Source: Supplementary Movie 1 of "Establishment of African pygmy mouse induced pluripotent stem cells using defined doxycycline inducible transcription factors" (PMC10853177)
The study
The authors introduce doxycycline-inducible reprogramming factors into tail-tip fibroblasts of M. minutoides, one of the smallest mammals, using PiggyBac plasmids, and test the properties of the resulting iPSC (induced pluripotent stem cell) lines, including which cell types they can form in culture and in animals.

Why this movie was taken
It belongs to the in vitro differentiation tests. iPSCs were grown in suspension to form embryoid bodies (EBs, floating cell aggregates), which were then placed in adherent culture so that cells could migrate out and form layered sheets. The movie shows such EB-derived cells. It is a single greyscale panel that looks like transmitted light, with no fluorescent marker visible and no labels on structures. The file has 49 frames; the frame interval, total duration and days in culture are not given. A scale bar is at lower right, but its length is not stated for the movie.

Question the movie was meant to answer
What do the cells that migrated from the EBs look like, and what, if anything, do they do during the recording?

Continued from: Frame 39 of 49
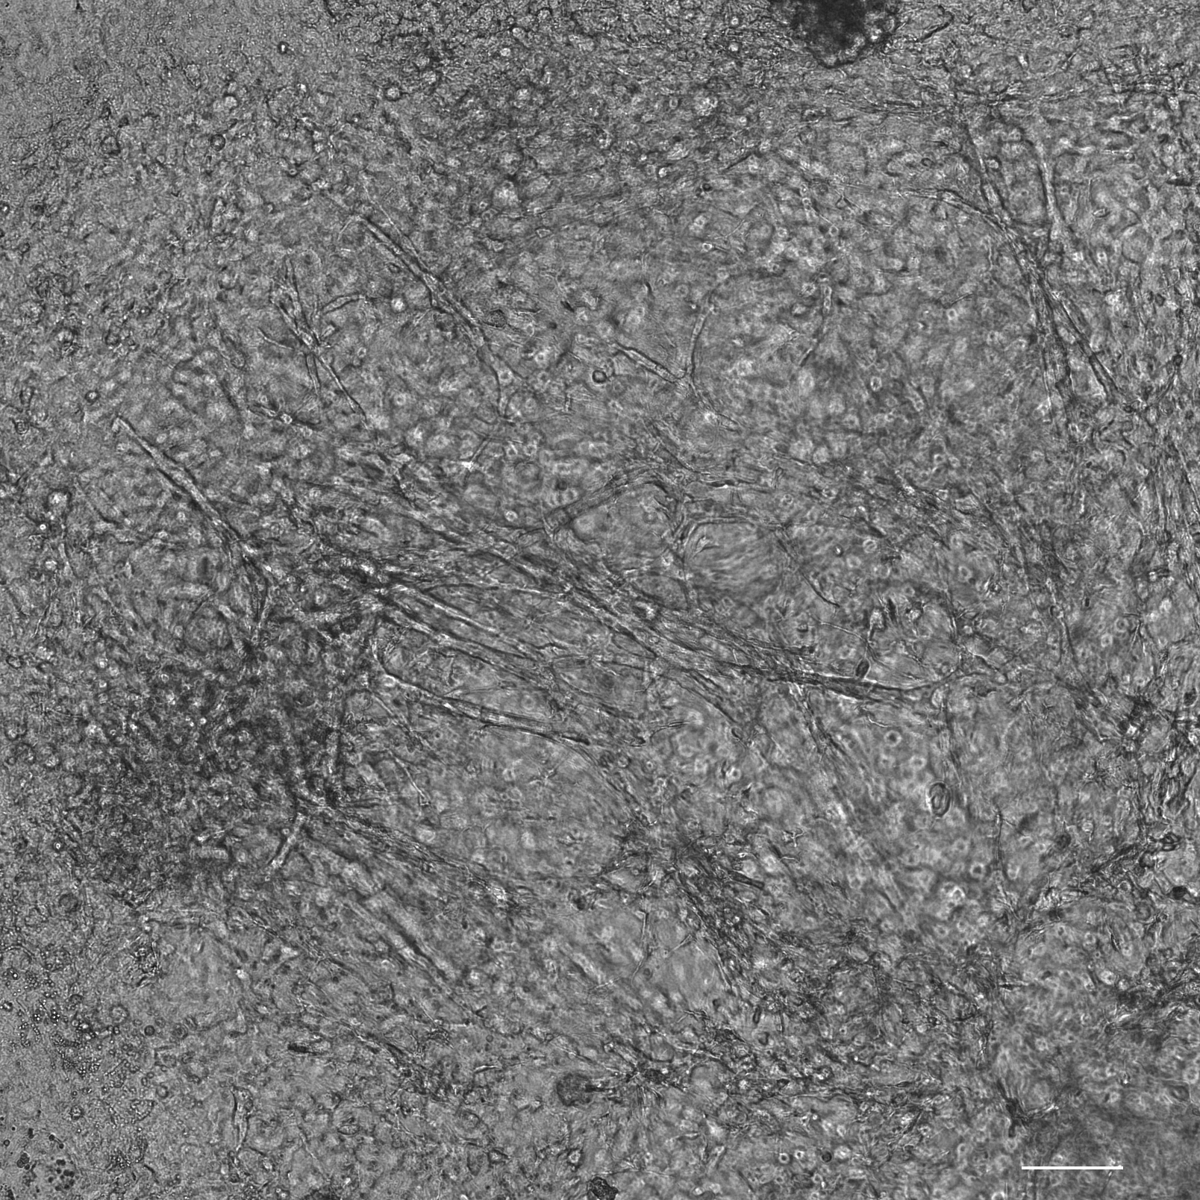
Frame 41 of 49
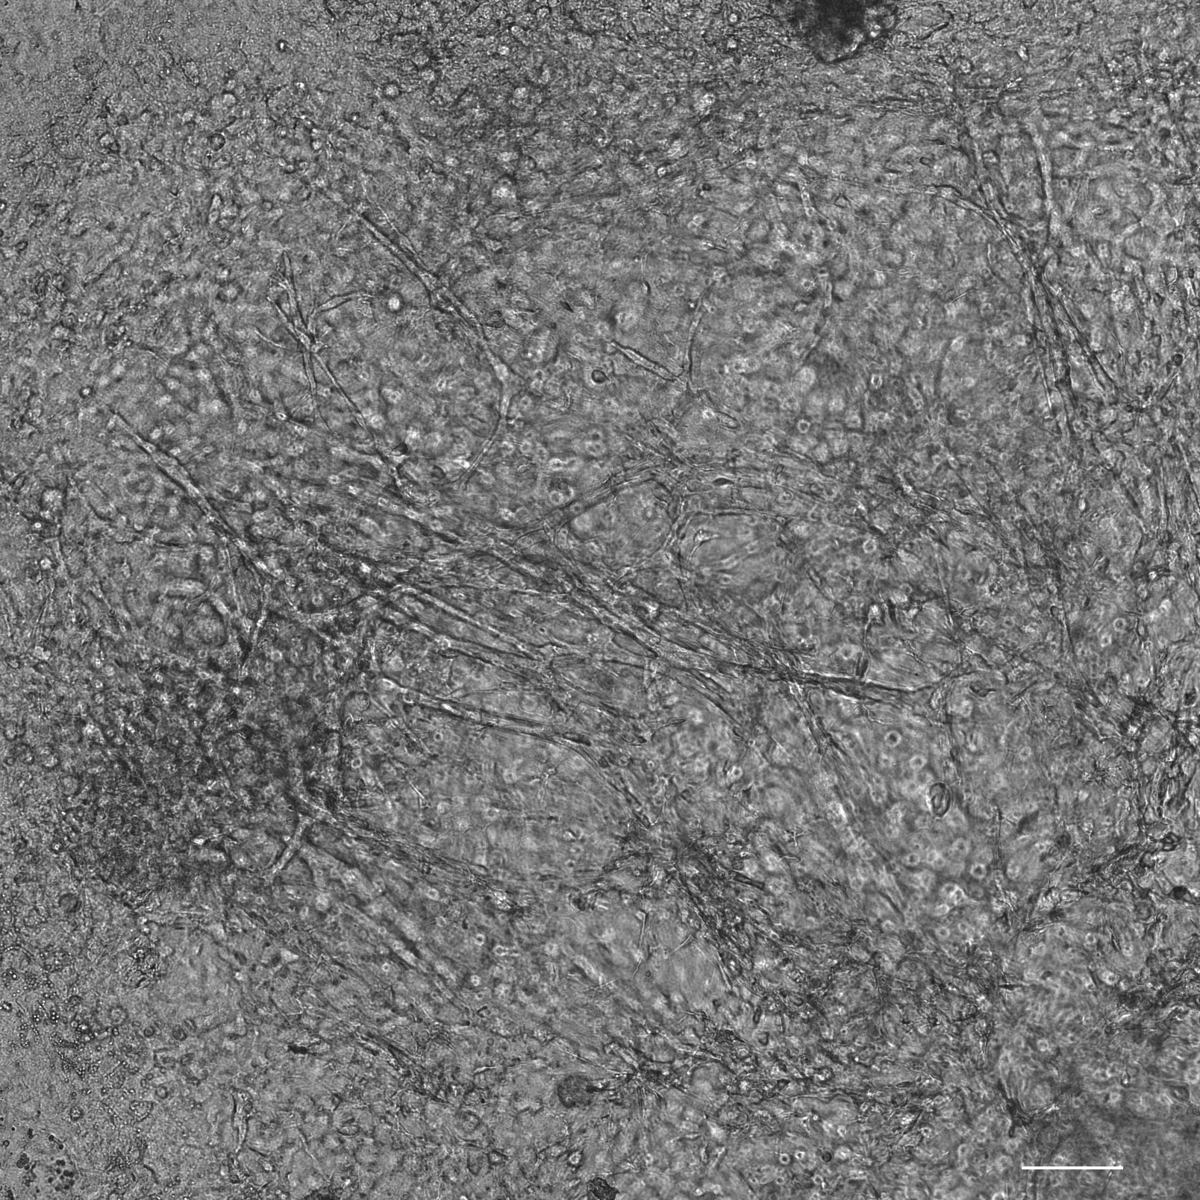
The contracting tissue is relaxing after the frame 38 pull, so the fifth pull also has its release. Between frames 39 and 41 the long fibre above the dark cell mass slides up and outward, while the bundle root on the mass's lower edge drops. As the layer tilts back, the upper-left fibre's curved lower end begins to show in frame 40 and is clear by 41, when short fibres surface again at the mass's upper edge. The tissue between the clump at the top edge and the central bundle stays displaced through frame 40 and is still more than half so at 41, again lagging the mass.

Near the mass, recovery takes about three frames whatever the preceding gap. At this sampling, then, the varying part is mainly the wait for the next trigger. In other muscle cells, calcium pumping and elastic recoil set the release.

Fibres near the mass return to nearly the same places with their branch points intact, so cells and matrix seem to stretch elastically without obvious slipping or net migration. Another pull would be expected around frames 44 to 46. Muscle type stays open.

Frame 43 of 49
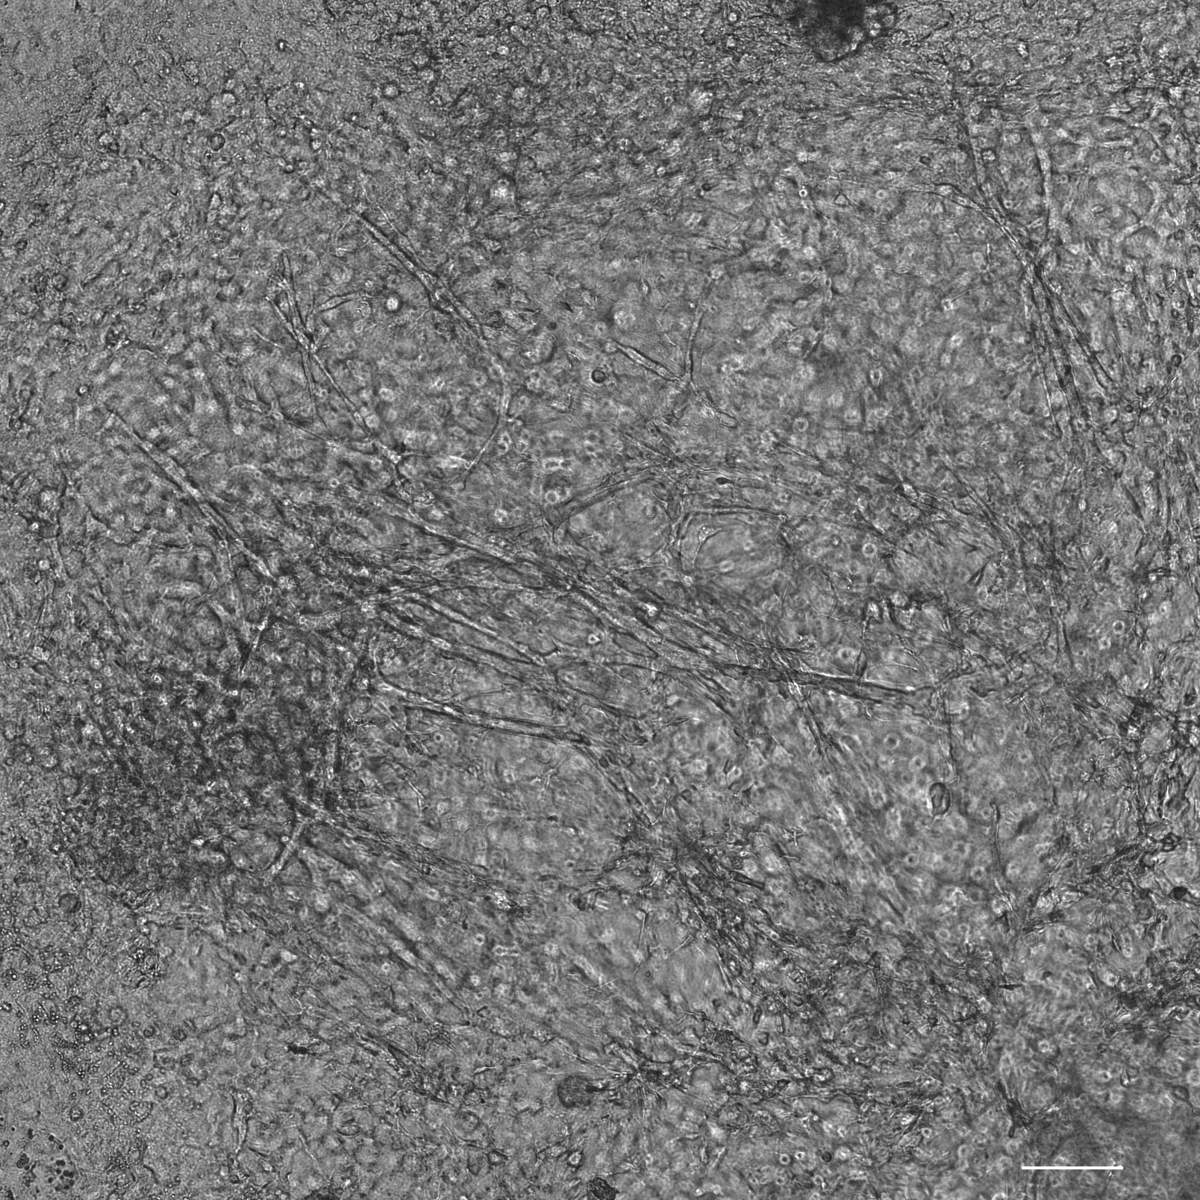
The contracting tissue has nearly finished relaxing and is now resting, with no new pull by frame 43, five frames after the last began. The long fibre above the dark cell mass ends slightly further outward, the bundle root on the mass's lower edge barely moves, and the upper-left fibre's curved lower end stays sharp. The muscle cells have probably lowered their calcium enough for myosin to let go, while the pacing cells approach threshold again.

Away from the mass, the late recoil completes. The tissue between the clump at the top edge and the central bundle slides back by about 7% of the scale bar's length, mostly by frame 42, and the upper-right bundle is nearly at its resting length. As this part tilts back, the slender fibre and the short fibre beside the central bundle fade, while curved fibres bordering the small clear patch above that bundle sharpen; the forked fibre nearby keeps its junction. The slender fibre also faded five frames after the frame 31 pull, so the late change belongs to each beat. Because the upper-right bundle shortens and re-lengthens each time, not every distant fibre is a passenger. Muscle type remains open.

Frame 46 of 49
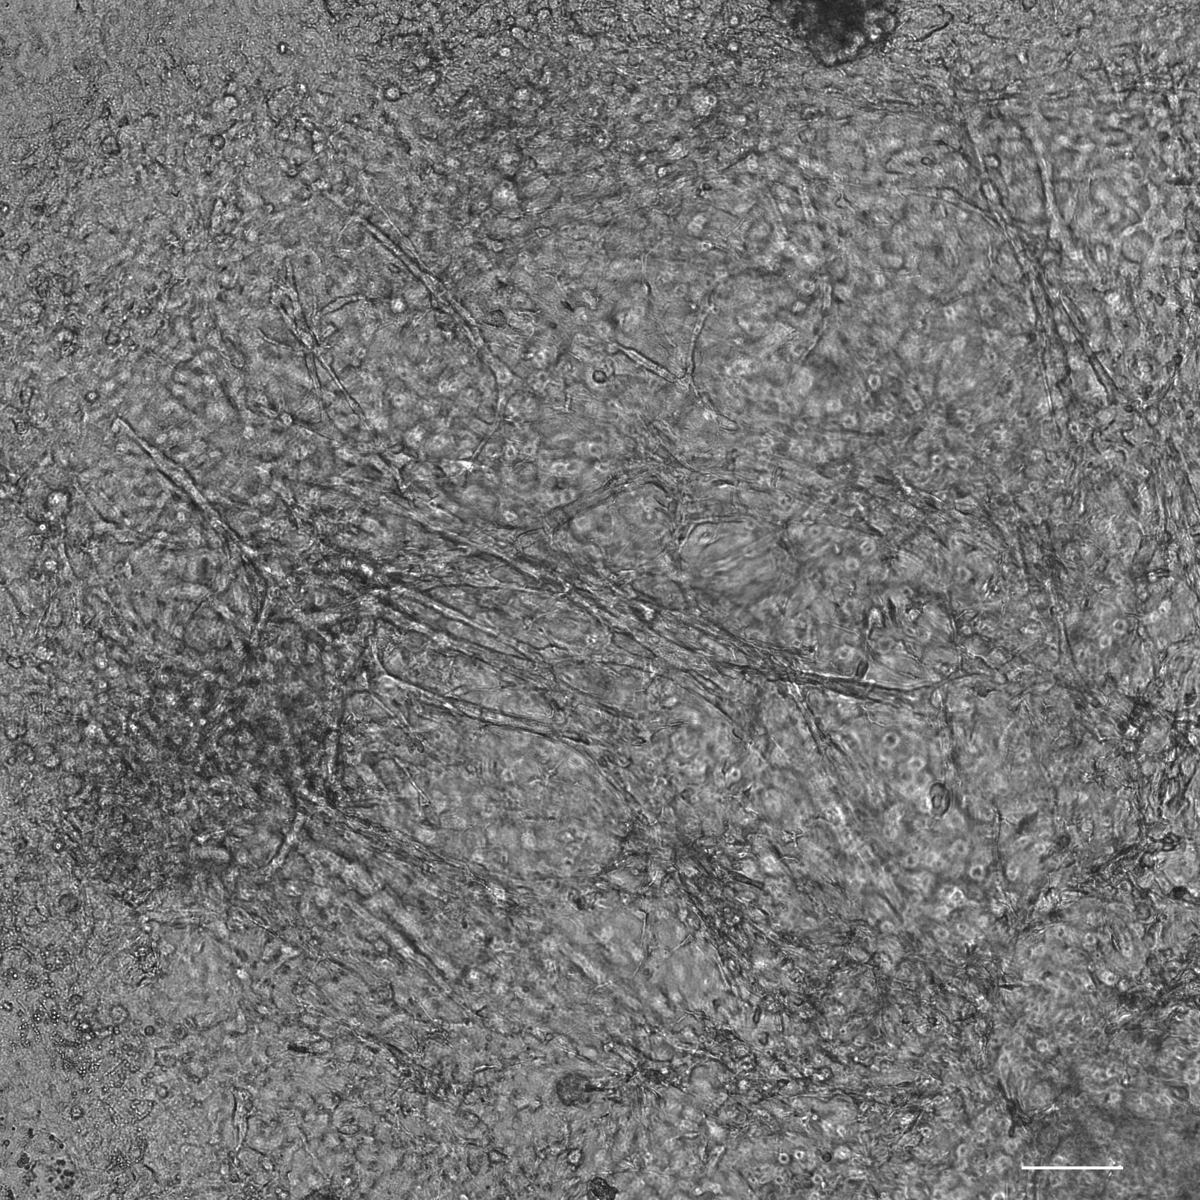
The outgrowth has contracted again, at the late end of the window I expected. The tissue rests through frame 44, starts inward near the dark cell mass in frame 45, and in frame 46 the long fibre above the mass is fully drawn down and inward, the bundle root on the lower edge has moved up, and the upper-left fibre's curved lower end has faded. The tissue between the clump at the top edge and the central bundle has hardly moved in frame 45 but is well displaced in 46, so the mass again leads.

The gaps between beats are now about nine, eight, seven, six and a half, seven and seven and a half frames. The pacing cells therefore sped up and then slowed a little, by random variation or a slow drift in excitability; so few beats can't separate these.

A slender fibre toward the upper right is already surfacing in the pull frame, as in frames 10, 18 and 25, but unlike frames 31 and 38. Those two caught an earlier phase of the pull, so the difference comes from sampling and not from a changed lag. Muscle type stays open.

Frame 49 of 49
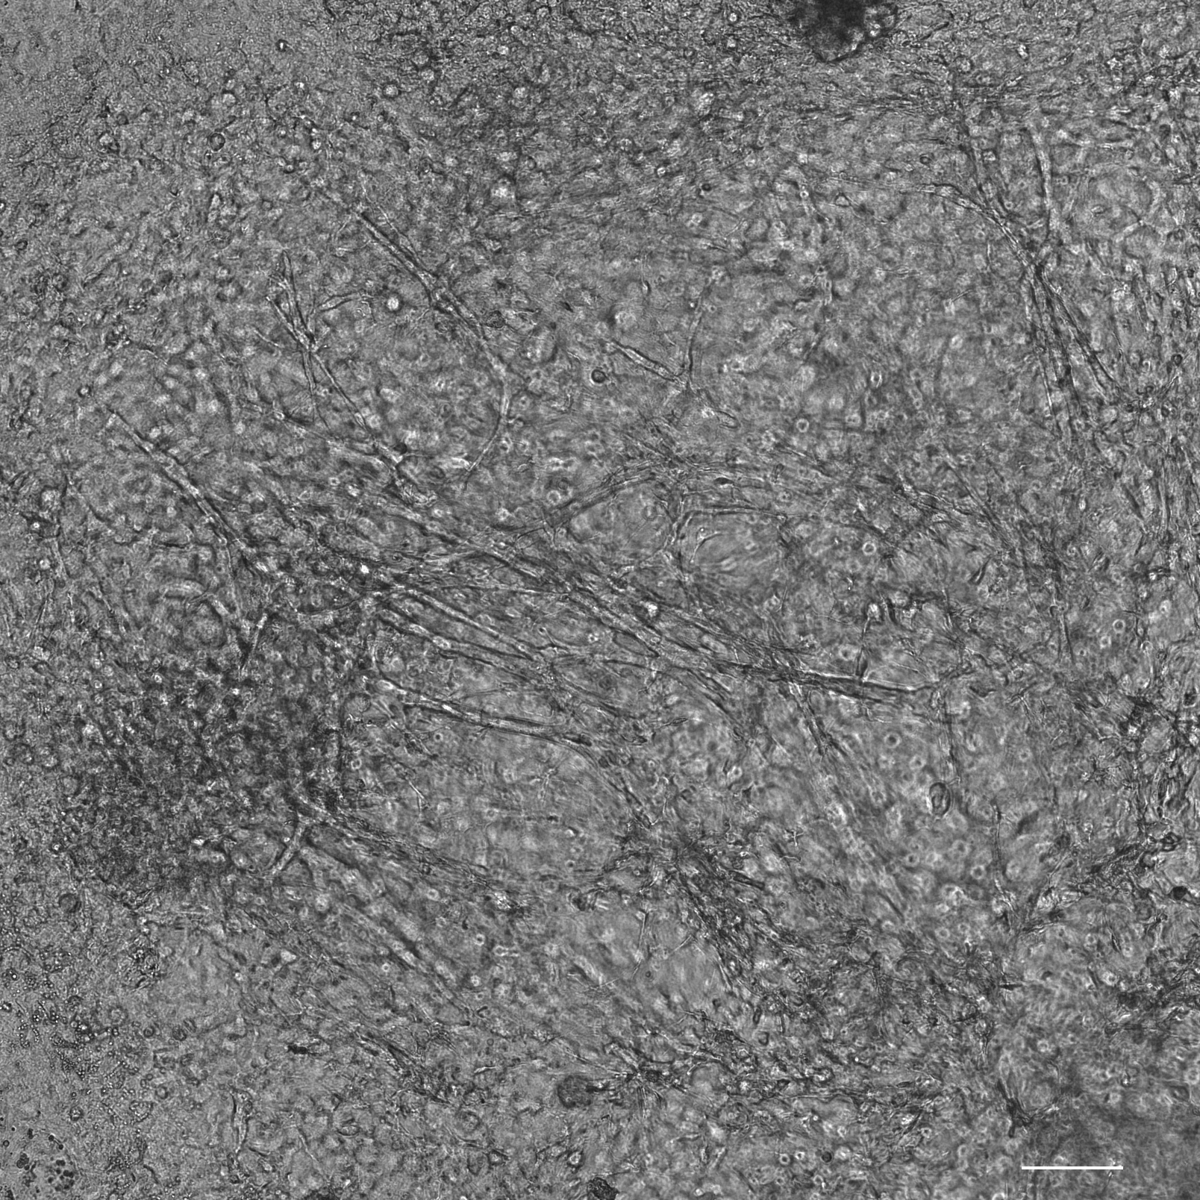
The contracting tissue has released again, so all six pulls that start within the recording are followed by near recovery about three frames later. From frame 46 to 49 the long fibre above the dark cell mass slides up and outward and the bundle root on the mass's lower edge drops. The upper-left fibre's curved lower end returns by 49, when short fibres also resurface at the mass's upper edge.

The far tissue, between the clump at the top edge and the central bundle, keeps moving to its peak in frame 47, when the upper-right bundle is about 5% shorter than at rest and the small spiky cell sharpens. It then recoils behind the mass, with about a quarter of its shift remaining at 49, as the slender fibre there fades.

The differentiated outgrowth therefore very probably contains self-pacing muscle at or near the mass, and probably also in the far tissue, pulling on passive fibres between. Beats that reach separated regions in the same order every time fit electrically coupled cardiomyocytes somewhat better than independent myotubes, but strain alone could link them. Sarcomere and lineage markers, or calcium imaging to locate the active cells, would help.

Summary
Pygmy mouse iPSCs that had left pluripotency formed a layered outgrowth: a bed of small cells, overlain by long bundled fibres, around a dense mass that is probably the flattened embryoid body. Much of this tissue beats. Pulls appear in frames 10, 18, 25, 31, 38 and 46, and each largely reverses within about three frames (by 13, 21, 28, 34, 41 and 49). Frame 1 shows the same drawn-in posture and relaxes by frame 4, so it probably caught an earlier beat.

Each beat begins around the dark mass, where tissue above and below converges by up to about a tenth of the scale bar's length. It peaks up to a frame later between the clump at the top edge and the central bundle, where tissue moves by about a sixth of the bar and the upper-right bundle shortens by about 5%. The upper-left fibre is stretched instead, and the lower margin hardly moves. The likely engine is muscle cells that depolarise spontaneously and release calcium, letting myosin pull on actin; calcium removal and elastic recoil would then restore the sheet. I saw no growth, division or net migration.

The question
The movie partly answers it. The cells form a crowded sheet with long, slender, sometimes branching fibres (frame 1), and the outgrowth contracts repeatedly. Relaxed postures in frames 13, 28, 36 and 49 show that the deformation is reversible. A nearly fixed lower margin and opposed movements elsewhere argue against stage drift, and the repeated sequence argues against settling.

Spontaneously active muscle is therefore very probable. The authors' caption calls the movie cardiac differentiation, and plated mouse embryoid bodies commonly develop beating cardiac areas (PMC6042741). The ordered spread of each beat fits that, but no marker is shown, and stem-cell-derived skeletal myotubes can also contract spontaneously (PMC4672046). Without a frame interval, the beat rate is unknown.

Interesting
First, the beat interval drifts smoothly: about nine, eight, seven, six and a half, seven, then seven and a half frames, while release stays near three. Uneven frame timing should have altered release too, so a change in pacemaker excitability, perhaps through warming or altered calcium handling, is likelier. I'm fairly sure of the timing but not of the cause. Longer, timestamped recordings at controlled temperature with calcium imaging would test this.

Second, there are probably two contracting regions. Tissue converges on the mass, and separately the upper-right bundle shortens in every beat. I'm moderately confident, because out-of-plane tilt could mimic some shortening. Displacement mapping with calcium imaging, then staining the same field for cardiac troponin T, skeletal myosin and myogenin, could locate and identify the active cells.

Third, the far region lags the mass in both pull and release, most clearly in frames 31 to 33 and 38 to 40. Spreading excitation or stretch-triggered firing seems likelier than passive dragging, since the far tissue moves more than the tissue by the mass, but confidence is modest. Fast volumetric calcium imaging, or laser-cutting the fibres between the regions, could show whether electrical or mechanical coupling links them.

